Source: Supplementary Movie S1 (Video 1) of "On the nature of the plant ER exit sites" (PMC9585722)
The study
The authors use high-resolution live confocal microscopy (Zeiss LSM880 with Airyscan detector, 100x oil objective) in plant leaf epidermal cells to study how the endoplasmic reticulum (ER), Golgi bodies and ER exit site markers are arranged in space and over time.

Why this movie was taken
It belongs to the basic description of the ER and Golgi in untreated cells. Tobacco (Nicotiana tabacum) leaf epidermal cells transiently express, after Agrobacterium infiltration, GFP-HDEL (green), which marks the ER lumen, and ST-mRFP (magenta), a sialyltransferase fusion that marks the medial/trans cisternae of Golgi bodies. No drug is described for this movie. It is a single merged two-colour panel of 40 frames. No clock or scale bar is printed; other time series in the paper have 0.8 s between frames, but the interval for this file is not stated. Individual Golgi bodies in plants are about 1 µm across.

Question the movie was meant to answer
How are Golgi bodies positioned relative to the ER in a living cell, and does either one move or change shape over time?

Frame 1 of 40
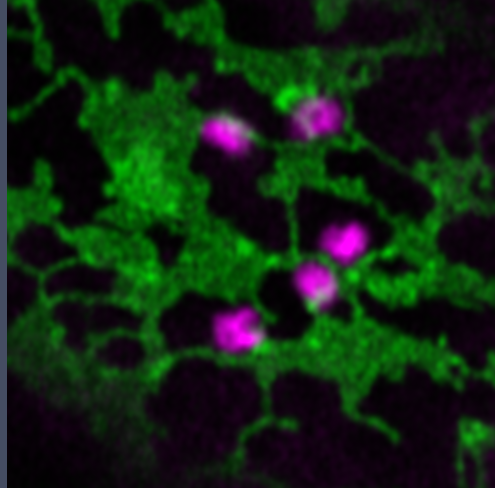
These are the cortical ER and Golgi of a leaf epidermal cell, probably in the thin cytoplasm pressed between the vacuole and plasma membrane. GFP-HDEL fills the ER lumen, kept there because the HDEL signal lets escaped protein be retrieved from the Golgi, and ST-mRFP sits in the medial and trans cisternae. In plants, cargo leaves the ER at exit sites closely tied to individual mobile Golgi stacks. Other work shows that actin and myosin drive much of the movement of both organelles, and that Golgi bodies pulled with optical tweezers can draw ER tubules along. The movie asks whether the two stay together as they move and reshape.

At this moment the ER mixes broad cisternal sheets with narrow tubules that meet at junctions and enclose polygonal gaps; some tubules appear to end freely. All five Golgi bodies lie against ER: two flank a tubule junction, and the others sit at sheet edges or along tubules, none isolated in a gap. One shows a paler-centred ST-mRFP ring, as expected of a cisternal disc seen nearly face-on. Where the markers overlap at Golgi margins, ER probably lies just above or below the stack within the optical section; overlap alone does not show membrane continuity. A single frame cannot reveal attachment, which needs shared movement.

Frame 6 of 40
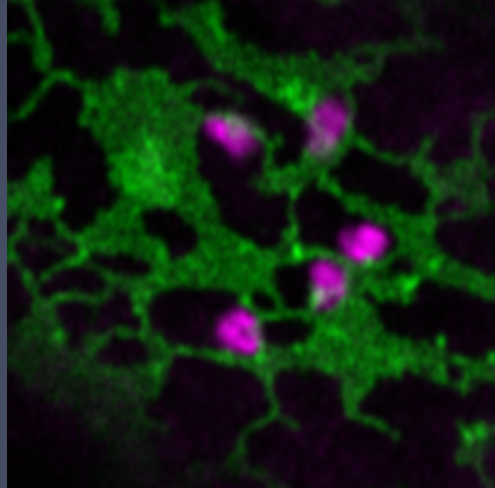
The ER rewires quickly while its Golgi bodies barely travel. Beside the lowest Golgi body, the free-ended tubule grows across the gap and meets the neighbouring sheet by about frames 3–4. It persists as a bridge, suggesting fusion, probably through an RHD3-type (atlastin-like) GTPase, with myosin-driven pulling a likely source of extension. Above the Golgi pair, a straight tubule kinks, seems to separate from its upper sheet at frame 4, then spans the gap again by frame 6; a brief excursion out of focus could mimic this break. The large sheet's opening widens and its side nearest the small polygons thins into strands, so membrane is shifting from sheet toward tubule.

The paired Golgi bodies shift together by roughly a third of a Golgi diameter, keeping their spacing and their ER contacts, which fits tethering but could also reflect shared cytoplasmic flow. The formerly ring-like stack now looks narrower, probably because its disc tilted rather than because its cisternae reshaped.

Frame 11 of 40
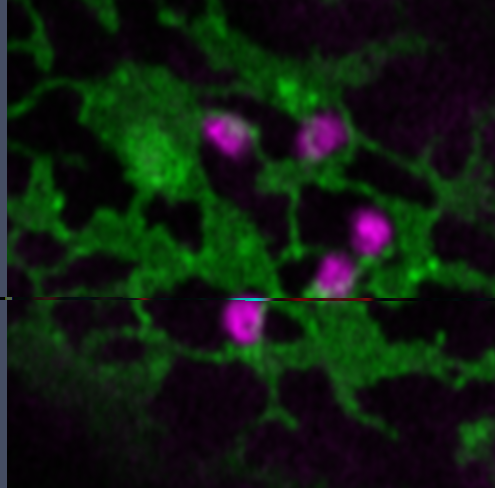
The ER keeps trading sheet for tubule while each Golgi body stays with its local patch. The large sheet's opening spreads until two bridges join its upper and lower lobes, and the two behave differently. The bridge facing the small polygons thins to a strand over frames 9–11, while the one facing the Golgi bodies pinches sharply at frame 9 but is broad again at frame 10, so loss of sheet can be reversed within a frame. Reticulons probably stabilise the new curved edges, though the movie does not show them. Near the upper-left Golgi body, a free-ended tubule extends from this sheet, reaches the neighbouring ER around frame 9 and remains there, closing a new polygon. The earlier bridge beside the lowest Golgi body merges with the adjacent strand, and the tiny gap between them closes; junction sliding is a likely mechanism.

The Golgi pair and the lowest body shift about a quarter of a diameter the same way, while the bright junction beside them barely moves, so whole-field drift is unlikely. The upper member of the pair changes from elongated to upright to round over frames 8–11, and the upper-right body becomes ring-like; stacks tilting at their ER contacts would explain both better than remodelled cisternae.

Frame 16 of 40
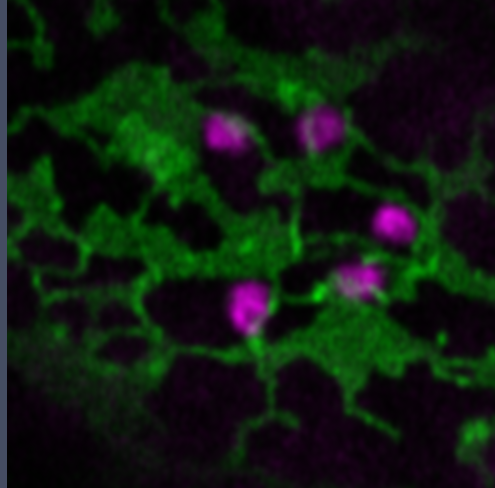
The Golgi pair now moves less as a unit. Both bodies shift sideways by a little over half a Golgi diameter, but the lower one moves mostly between frames 11 and 12 and then stalls, while the upper moves in smaller steps until about frame 15, so their spacing widens. This weakens simple bulk flow as the explanation and suits local, intermittent forces, probably myosin pulling on each Golgi–ER patch.

The ER remodels around them. The sheet beside the upper body narrows to strands, and from about frame 14 two fine tubules become visible between the pair. The broad link between the central and lower sheets thins to a tubule with a bright node near the lower body, enlarging the gap beneath it. The lowest Golgi body moves about a third of a diameter toward the central sheet, with an ER stalk still at its base, consistent with tethering but not showing which organelle pulls. The upper two barely move.

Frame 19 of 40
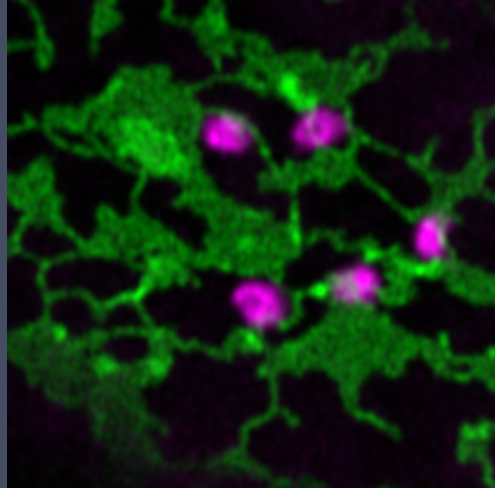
The Golgi pair uncouples. After almost no movement between frames 16 and 17, the upper body travels nearly one Golgi diameter in two steps by frame 19, while its partner barely moves. This start-stop motion strengthens the case for local force, probably myosin-driven, over shared flow. The upper body remains with ER, but the relationship changes: it moves onto a neighbouring strand, which now lies along its far edge, so a Golgi body can shift relative to the surrounding network. The bent tubule leading toward it straightens by frame 19, as if pulled taut, though the puller is unseen.

Between the pair, the two fine tubules converge into one by frame 18, probably by junction sliding or zippering. GFP-HDEL brightens across the whole field over these frames, so a focus or recording change could account for part of this. The lowest Golgi body swings its long axis by about 50° between frames 16 and 18, then looks rounder at frame 19; a stack rotating and then tilting fits, and brightening alone would not turn it. ER wraps its flank and a node stays at its base, while the node's link to the lower sheet thins. The upper two bodies remain nearly stationary.

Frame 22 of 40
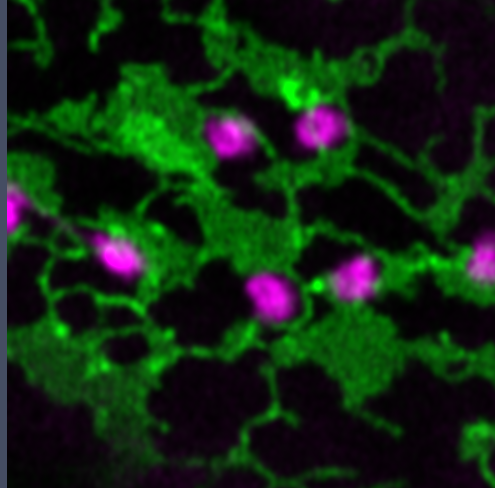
A fast-moving Golgi body enters the mapped patch, travelling while its neighbours mostly dwell. It appears at the edge in frame 20, then advances at least one Golgi diameter per frame, roughly along the ER strand that already joined two sheets, and by frame 22 lies against the second sheet. Such speed beside nearly stationary stacks argues for selective transport, probably by myosin XI on actin aligned with the ER.

A thin ST-mRFP strand trails it toward a second arriving Golgi body, suggesting a Golgi membrane tubule stretched between stacks. Continuity is unproven, since motion during scanning or close overlap could contribute. ER around the newcomer's path rearranges into small loops.

The upper member of the old pair moves about another diameter away, its partner almost still, and leaves the strand it had recently joined; bright ER still spans the widening space. Golgi–ER association therefore persists while particular contacts change. The neck between the newcomer's sheet and the central sheet also narrows.

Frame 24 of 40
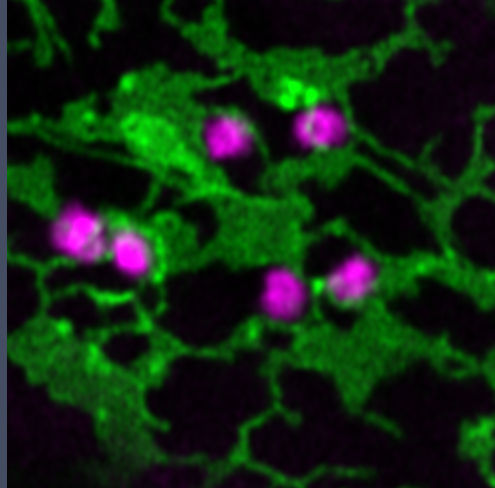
The two arriving Golgi bodies now form a close pair because their run ends unevenly: the leader nearly stops by frame 23, while the follower keeps advancing by most of a diameter per frame until they abut at frame 24. The ST-mRFP strand between them shortens and is no longer distinguishable once they meet. A shared actin track with the leader stalled would explain this, as would a membrane tether drawing them together; contact does not establish fusion. ER lines the leader's far flank, and the neighbouring sheet shrinks and gains a small opening.

The upper member of the old pair leaves the field by frame 24, yet the strand it lay beside remains, so Golgi transport need not carry all adjacent ER along. Its former partner barely moves, while the lowest body shifts about a quarter-diameter toward that partner by frame 23.

The tubule joining the central sheet to the ER above forms a loop at frame 23 and is gone by frame 24, consistent with detachment and retraction into the sheet, although it may have left focus.

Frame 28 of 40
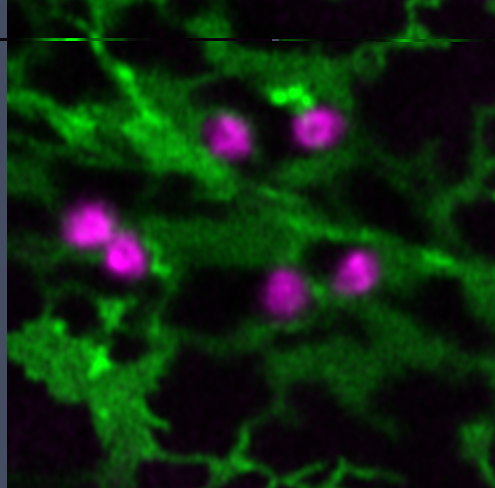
The Golgi bodies dwell while the ER between them keeps reshaping. By about frames 25–26 the central sheet and the sheet beside the newly arrived pair become one broad cisterna, as the opening between them fills in; this reverses the earlier narrowing, so sheet-to-tubule conversion runs both ways. Near the lower-left sheet, a fine tubule loop condenses into a small patch by frame 27, although focus is already softening there.

The new Golgi pair stays together without further travel: the follower moves roughly a quarter-diameter and presses against the leader, yet two profiles remain, so there is still no evidence of fusion. ER continues to line the leader's far flank, and the other four bodies scarcely move.

Bright, straight ER strands emerge through and beyond the upper sheets in frames 27–28. They may be ER streaming along actin bundles, but nearby tubules blur together at frame 28, so a focal shift onto deeper ER is equally plausible, and apparent tubule losses there are unreliable.

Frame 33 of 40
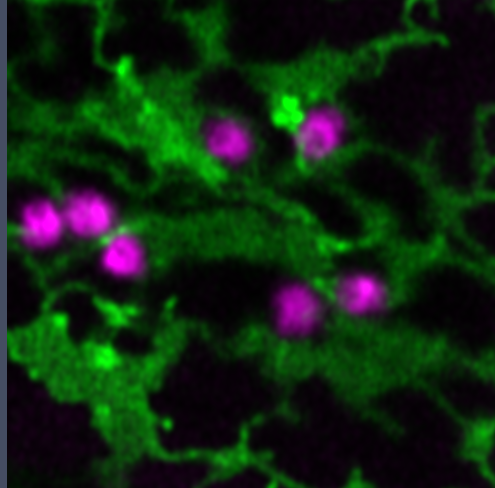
A third Golgi body joins the newly arrived pair, and the trio becomes a queue. It enters between frames 28 and 29, then creeps until it nearly touches the follower. Repeated fast arrival and stalling here fits a shared actin track with a local stopping point, though neither is visible. The follower and leader meanwhile separate slightly, and an ER strand lies between them from frame 29, so their close contact was not fusion and the earlier tether idea weakens.

Beside the lowest Golgi body, a straight ER strand extends from the central sheet, passes between that stack and its neighbour to the lower sheet at frame 30, then shortens and is gone by frame 32, leaving the node. The ER is at its most blurred in these frames, so the strand may have retracted or slipped out of the plane. The lowest body makes its largest step, about a third of a diameter, as the strand shortens, while its neighbour drifts the same way more gradually; their coupling remains uncertain.

The dense ER puncta beside the upper-right body gather into a clump against its flank.

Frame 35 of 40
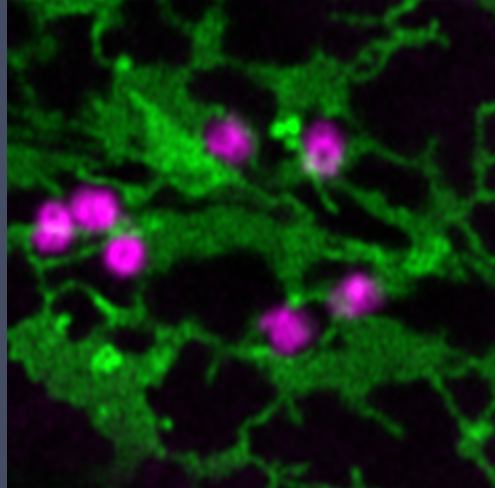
The upper-right Golgi body now shifts with its ER surroundings. Between frames 33 and 35 it moves about a third of a diameter, and the neighbouring ER puncta move a similar distance. A short ER stub at its leading flank lengthens at each frame into a free-ended tubule reaching nearly a Golgi diameter into the gap. The tubule extends ahead of the stack rather than trailing it, so simple dragging by the Golgi is unlikely; a separate motor-driven pull on the tip is a better guess.

The lowest body moves about half a diameter, mostly after frame 34. Up to frame 34 the node slides across its upper edge; in the following step node and stack shift together, and the node's link to the central sheet narrows to a stalk. This fits tethering in that step but not throughout, while its near-stationary neighbour weakens the idea that those two stacks are coupled.

On the far side of that neighbour, toward the upper-right body, an ER junction shifts about one Golgi diameter along a straight strand, mostly by frame 34, elongating a polygon. Junction sliding fits, although sharper focus may reveal some tubules. The trio remains queued.

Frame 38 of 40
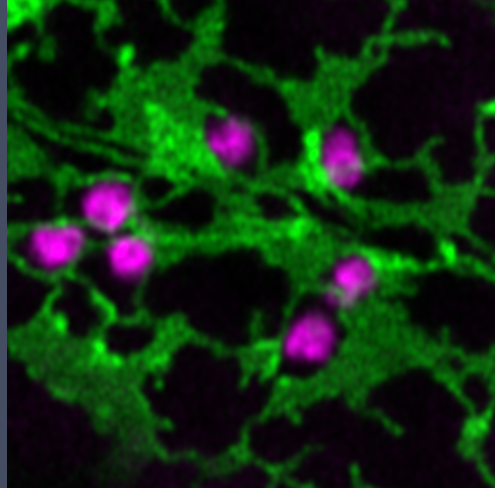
The lowest Golgi body recoils, then moves on and sheds one ER contact. At frame 36 it swings back about a third of a diameter, almost to where it lay at frame 34, and the node on its upper edge draws back toward the central sheet too. An elastic link relaxing would do this, but so would a reversed motor pull. By frame 37 the body advances nearly half a diameter toward the lower sheet, then slows. The node touches it until frame 36, but at frame 37 stays behind on the central sheet's corner, separated from the stack, and by frame 38 is indistinct. The node is therefore at most a temporary tether. A fine strand beside the stack and the surrounding sheet still offer contacts.

Meanwhile its neighbour shifts about a third of a diameter the other way, arguing against shared flow. The central sheet fills the gap beside that neighbour by frame 37, while its upper side joins the sheet above through a mesh with openings, so expansion and perforation coexist.

At the upper-right body, puncta rearrange from a clump into a row along its flank, and both move together, mostly after frame 37. Its free tubule end is no longer clear at frame 38, possibly after joining a nearby strand. The queue loosens as the outermost stack and the follower part while the leader stays put.

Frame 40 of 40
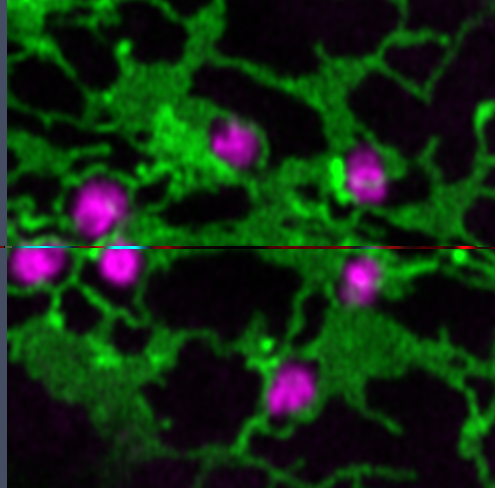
The lowest Golgi body picks up speed again as it leaves its neighbour, moving just over one diameter toward the lower sheet's edge, with the longer step after frame 39. A bright ER punctum nearby barely moves, so neither field drift nor the recording fault across frame 40 explains this. The sheet arm ahead narrows to a rim around the stack, while an ER strand from the central sheet becomes distinct behind it, perhaps drawn out by tethering or simply newly in focus.

The upper-right body travels about two-thirds of a diameter in roughly equal steps, with the row of puncta still against its flank, so this ER contact outlasts the node's. The queue's outermost stack moves a little over half a diameter on a course roughly perpendicular to this, favouring local forces over shared flow.

Beyond the upper sheet, on the outer side of the upper-right body, a free-ended tubule appears at frame 39, and by frame 40 meets another at a sharp bend, probably by fusion. Throughout the movie, then, Golgi bodies stay near ER but exchange particular contacts while both organelles move.

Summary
In this leaf epidermal cell, the cortical ER continually exchanges sheet for tubule while Golgi bodies stay close to it. GFP-HDEL fills the ER lumen and ST-mRFP marks medial/trans cisternae. Other work attributes much of this movement to actin and myosin, which are not labelled here.

Between frames 1 and 11, free tubule ends meet neighbouring ER and form lasting links, while Golgi bodies mostly dwell; a sheet bridge pinches at frame 9 and refills at once. From frames 11 to 24, a Golgi pair separates and its upper member leaves the field. Two other Golgi bodies travel rapidly in from frame 20 and abut by frame 24; a third joins them at frames 29–33. They remain distinct, so no fusion is seen. The central ER narrows, then broadens into a larger cisterna by frames 25–26. From frames 33 to 40, the upper-right and lowest Golgi bodies move, keeping ER nearby but changing some contacts; the lowest one swings out at frame 35 and back at frame 36 before running on. The interval is unstated; at 0.8 s per frame, the movie would last about 31 s.

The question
The movie answers the question partly. Golgi bodies lie beside sheets, tubules or junctions throughout (frames 1, 16, 24, 33 and 40), often with ER along a flank. Both organelles move: Golgi bodies alternate dwelling with runs (frames 17–24 and 37–40), and the ER remodels throughout. Golgi profiles also change, particularly in frames 8–11 and 16–19, but discs turning and tilting explain this more simply than remodelled cisternae.

What the movie leaves unresolved is attachment. Some ER moves with a Golgi body (frames 33–40), while other contacts are lost (frames 22 and 37). One optical plane, focus shifts (ER detail is softest in frames 28–33) and no exit-site marker leave tethering, membrane continuity and the direction of pulling unproven. In other work, trapped plant Golgi bodies do pull ER tubules with them (PMC5853478).

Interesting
First, bright ER puncta flank the upper-right Golgi body in several frames and accompany it from frames 33 to 40 while rearranging. They could be ER specialised at the Golgi interface, folded membrane or GFP-HDEL accumulation. Their co-movement is fairly certain; their identity is not. Exit-site markers such as SEC16 or SEC24, and correlative electron microscopy, could distinguish these.

Second, the free-ended tubule below the lower sheet keeps its tip within about a fifth of a Golgi diameter across frames 1, 16, 24 and 40, though it is faint in frame 33. An ER–plasma membrane contact might anchor it. I am confident the tip persists, less sure that it is anchored. Co-imaging VAP27 or NET3C, then disrupting them, would test this.

Third, three Golgi bodies arrive and stall in the same area in frames 20–33, with an ST-mRFP strand briefly linking the first two. The queue is clear; a shared actin track is a guess, and a membrane link is weakly supported. Faster imaging with an actin marker, latrunculin B treatment and photobleaching of one stack would test both.

